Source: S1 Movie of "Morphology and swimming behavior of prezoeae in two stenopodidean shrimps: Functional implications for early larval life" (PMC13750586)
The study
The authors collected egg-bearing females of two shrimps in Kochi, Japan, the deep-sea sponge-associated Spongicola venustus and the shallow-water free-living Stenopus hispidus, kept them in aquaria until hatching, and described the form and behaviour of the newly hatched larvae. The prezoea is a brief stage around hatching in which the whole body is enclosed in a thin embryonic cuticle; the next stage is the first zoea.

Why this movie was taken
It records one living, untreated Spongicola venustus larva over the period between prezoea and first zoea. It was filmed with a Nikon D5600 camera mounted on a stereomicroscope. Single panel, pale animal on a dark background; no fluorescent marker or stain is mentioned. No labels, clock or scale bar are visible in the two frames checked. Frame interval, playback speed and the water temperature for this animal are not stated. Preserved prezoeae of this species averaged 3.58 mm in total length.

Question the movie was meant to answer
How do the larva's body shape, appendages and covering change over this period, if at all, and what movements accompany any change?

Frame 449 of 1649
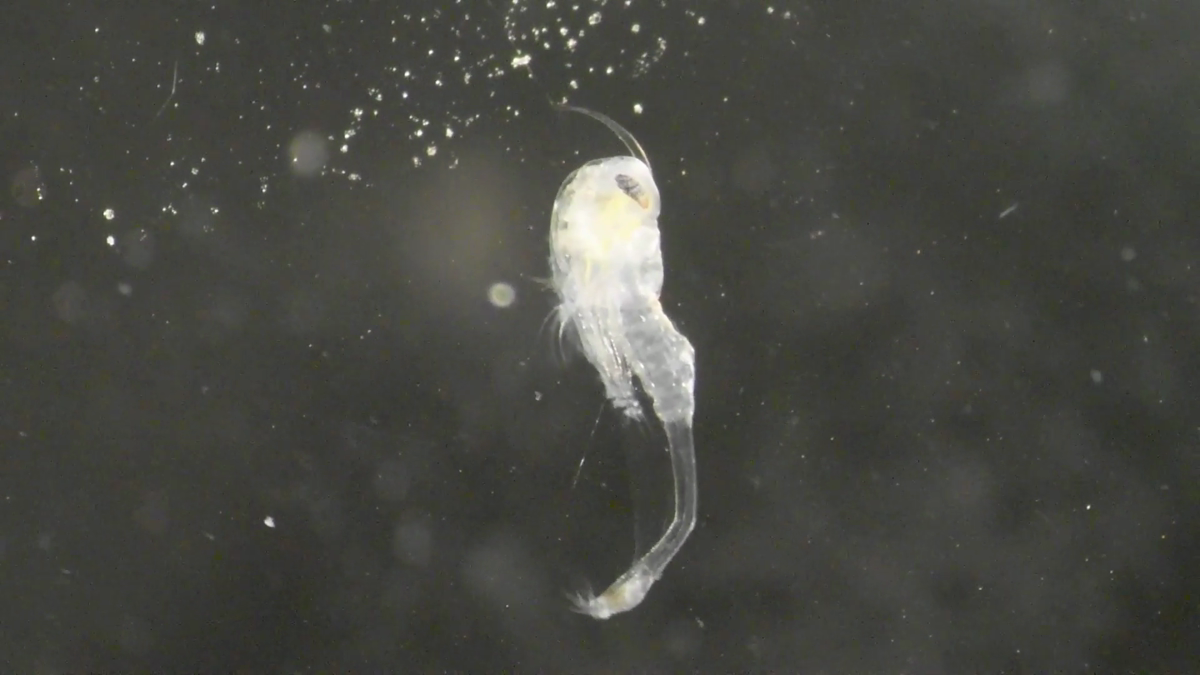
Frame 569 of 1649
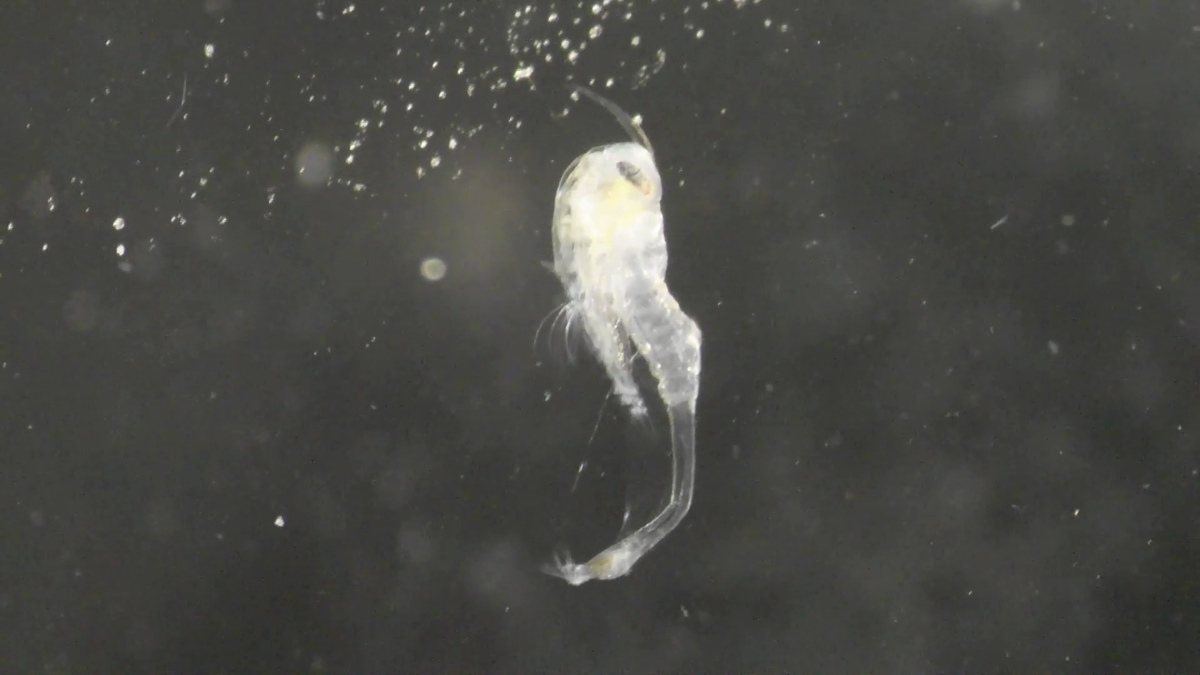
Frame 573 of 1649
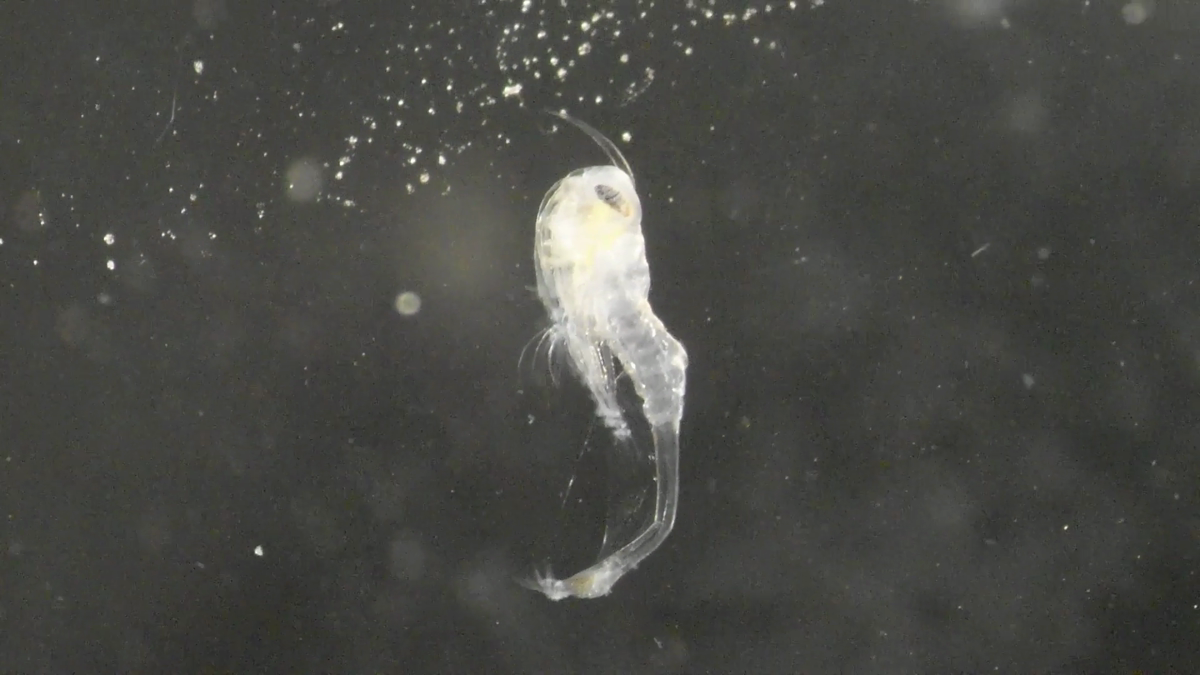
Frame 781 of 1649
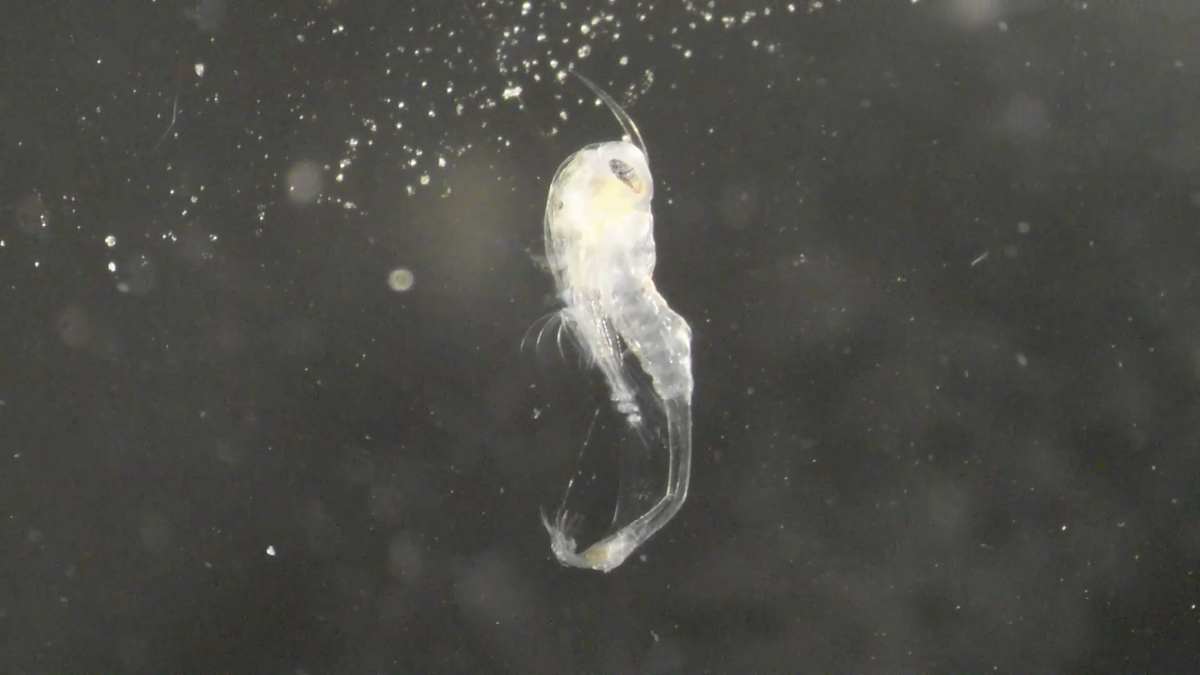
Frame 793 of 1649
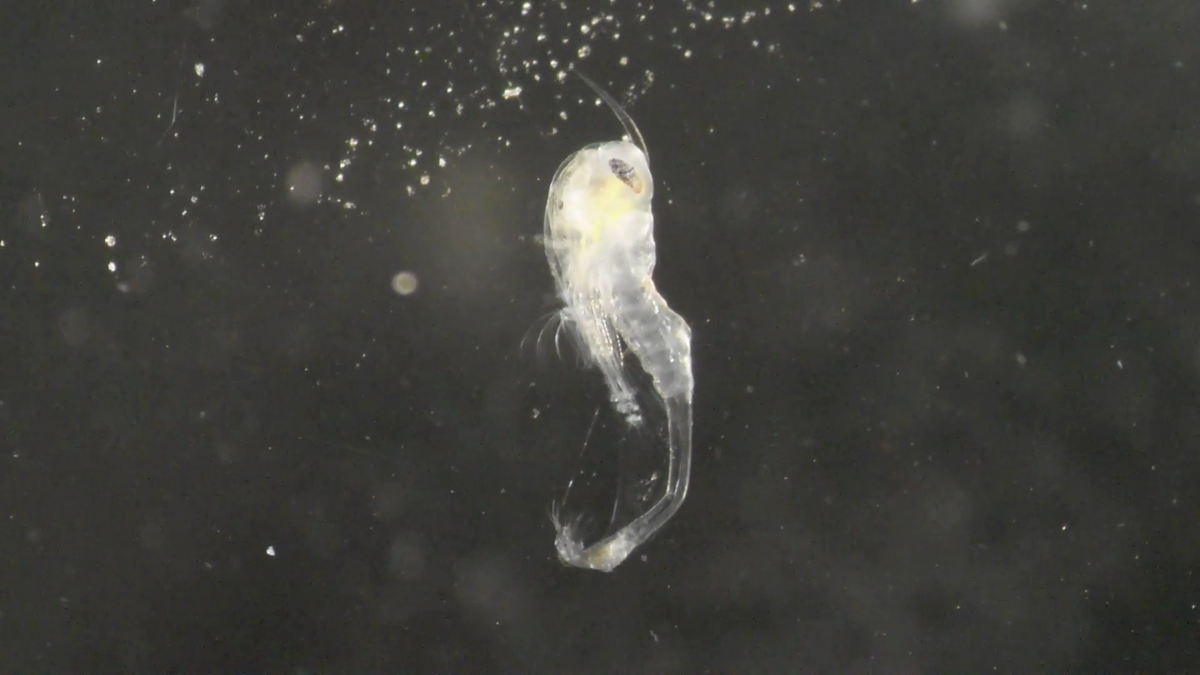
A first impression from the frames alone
The long-held abdominal kink may be a bowstring effect of the old cuticle rather than flexor tone. Seen: the narrow hind abdomen bends sharply partway along. It keeps that angle from about frames 471 to 895 with no visible muscle cycling, while fine lines and a faint sheet span the inside of the bend. Once the front appendages burst out and the strand of old cuticle slackens (942-989), the kink opens into a smooth curve. Later voluntary bending (1209-1225) is instead centred further forward, at the hump on the broad segmented abdomen. Inference: if muscle alone set the first bend, it need not open when the limb sheaths come loose, and it would probably use the same hinge later. A taut membrane tied to limb tips and telson would hold the tail passively, could store elastic strain, and would let go when its front anchor gives way. This competes with the flexor-tone reading in the notes.

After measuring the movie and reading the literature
Shrinking old-skin tether pulls sheaths toward tail
In two filmed shrimp larvae of different species, the empty leg covers are drawn toward the tail along a sheet or thread of old skin as the larva molts; in one of the two the tail also kinks sharply, but whether the sheet causes that kink was not tested, and the kink opened once while the sheet was still attached.

Cause could not be tested here. No movie shows a cut sheet or relaxed muscle, and the one natural test goes against a purely passive bowstring: at frames 472-496 the kink opens from 39 to 27 deg and returns with the sheet still attached.

The observation is partly right. In the single Spongicola venustus larva, a smooth 20 deg bend sharpens within about 12 frames to a mid-tube kink of 39-45 deg and later opens to about 17 deg. Opening is earlier than reported, at 910-922. The bend is not steady, and one of the 'fine lines' is background. The later bend at the hump is real.

What repeats is movement of the shed skin. In 2 of 2 molting larvae, the tips of the limb sheaths close on the telson. In S. venustus the distance falls from 193 px to about 147 px during the kink, holds near 151 px during the final opening, and drops to about 115 px after the legs slip out. In Stenopus hispidus it falls from 221 to 102 px while the tail's end-to-end length stays at 223-231 px, beside a straight-looking thread. The tail's straightening is therefore not what moves the sheath in that larva. I infer that the sheet is stretched and shortens elastically; leg motion or backward sliding of the telson cuticle are not excluded.

Does that tension bend the tail? The evidence is mixed. For: tail straightness and sheath position change together (r = 0.51), and the kink opens as the legs come free. Against: of three openings during the held phase, the sheath advanced in two and not in the third, and the sheath-telson distance lengthened in none. The kink returned after 484 with the sheath stationary. S. hispidus has the same tether but no kink, and its bend stays at 23-25 deg after release. So the kink is 1 of 2 larvae, and its cause is open.

The paper already reports that the cuticle is pulled away through a connecting membrane, crediting extension movements of the pleon. Figs 1 and 3, opened in the reviewer PDF, show no molt; Fig 3A draws the hinge region without a joint. Left as new are the kink, its re-opening, and sheath retraction without tail straightening. The claim covers one larva of each species. Cutting the sheet, or relaxing muscle with it intact, would decide the rest.

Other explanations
Passive bowstring alone (about 12%). For: kink appears as the sheet shortens; final bend is near the pre-kink value; 2 of 3 held-phase openings come with sheath advance, as slipping of the front anchor would give. Against: 1 of 3 openings has no sheath advance; after 484 the kink returns with the sheath stationary; in S2 the bend grows to 26 deg and stays 23-25 deg after leg release.
Flexor tone with the sheet incidental to the bend (about 25%). For: S2 as above; re-kinking at 484-496 without sheath movement. Against: kink opening coincides with leg release in S1, and changes in tail straightness and sheath position are correlated (r = 0.51; shifted null 95% -0.23 to 0.24).
Pleonal extension as the mover of the sheath, as the paper states (about 10% as the whole account). For: sheath and tail move together in 2 of 3 openings. Against: the sheath-telson distance lengthened in 0 of 3; in S2 the sheath travels with no tail straightening; in S1 the sheath moves back 24 px over 445-880 while the tail bends more. My earlier claim that the distance grew 175 to 179 px at 475-484 used a selected sub-interval; over the whole event it fell by 5.7 px, so I withdraw it.
Viewing-angle artefact (about 3%): eye-hump length is stable and the hinge is visible in raw frames.

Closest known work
PMC13750586 (source; opened): nearest. Same membrane, same two movies, sheath drawn toward the telson. Left as new: the kink and its re-opening in S. venustus, and the measurement that in S2 the sheath closes on the telson without the tail straightening, which fits poorly with extension movements as the mover. PMC11883442 (opened, keyword passages): Neocaridina tail shape through the first molt; no cuticle tether in those passages. PMC4099128 (not opened): posture and shedding in nematodes, distant. Eight searches; older prezoea literature outside open PMC unchecked.

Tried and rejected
Sheet-edge tracing for straightness: locked onto debris and the abdomen. Abdomen elongation before frame 440: unstable junction. Angles at 922-943: telson cuticle in the outline. Hinge-position jump at 640-650: reference artefact. Beaded line: background. 'Tail pulls and lengthens the string' at 475-484: withdrawn, 0 of 3 openings show net lengthening. Pulses as a regular ratchet: only 3 events, 2 with sheath advance.

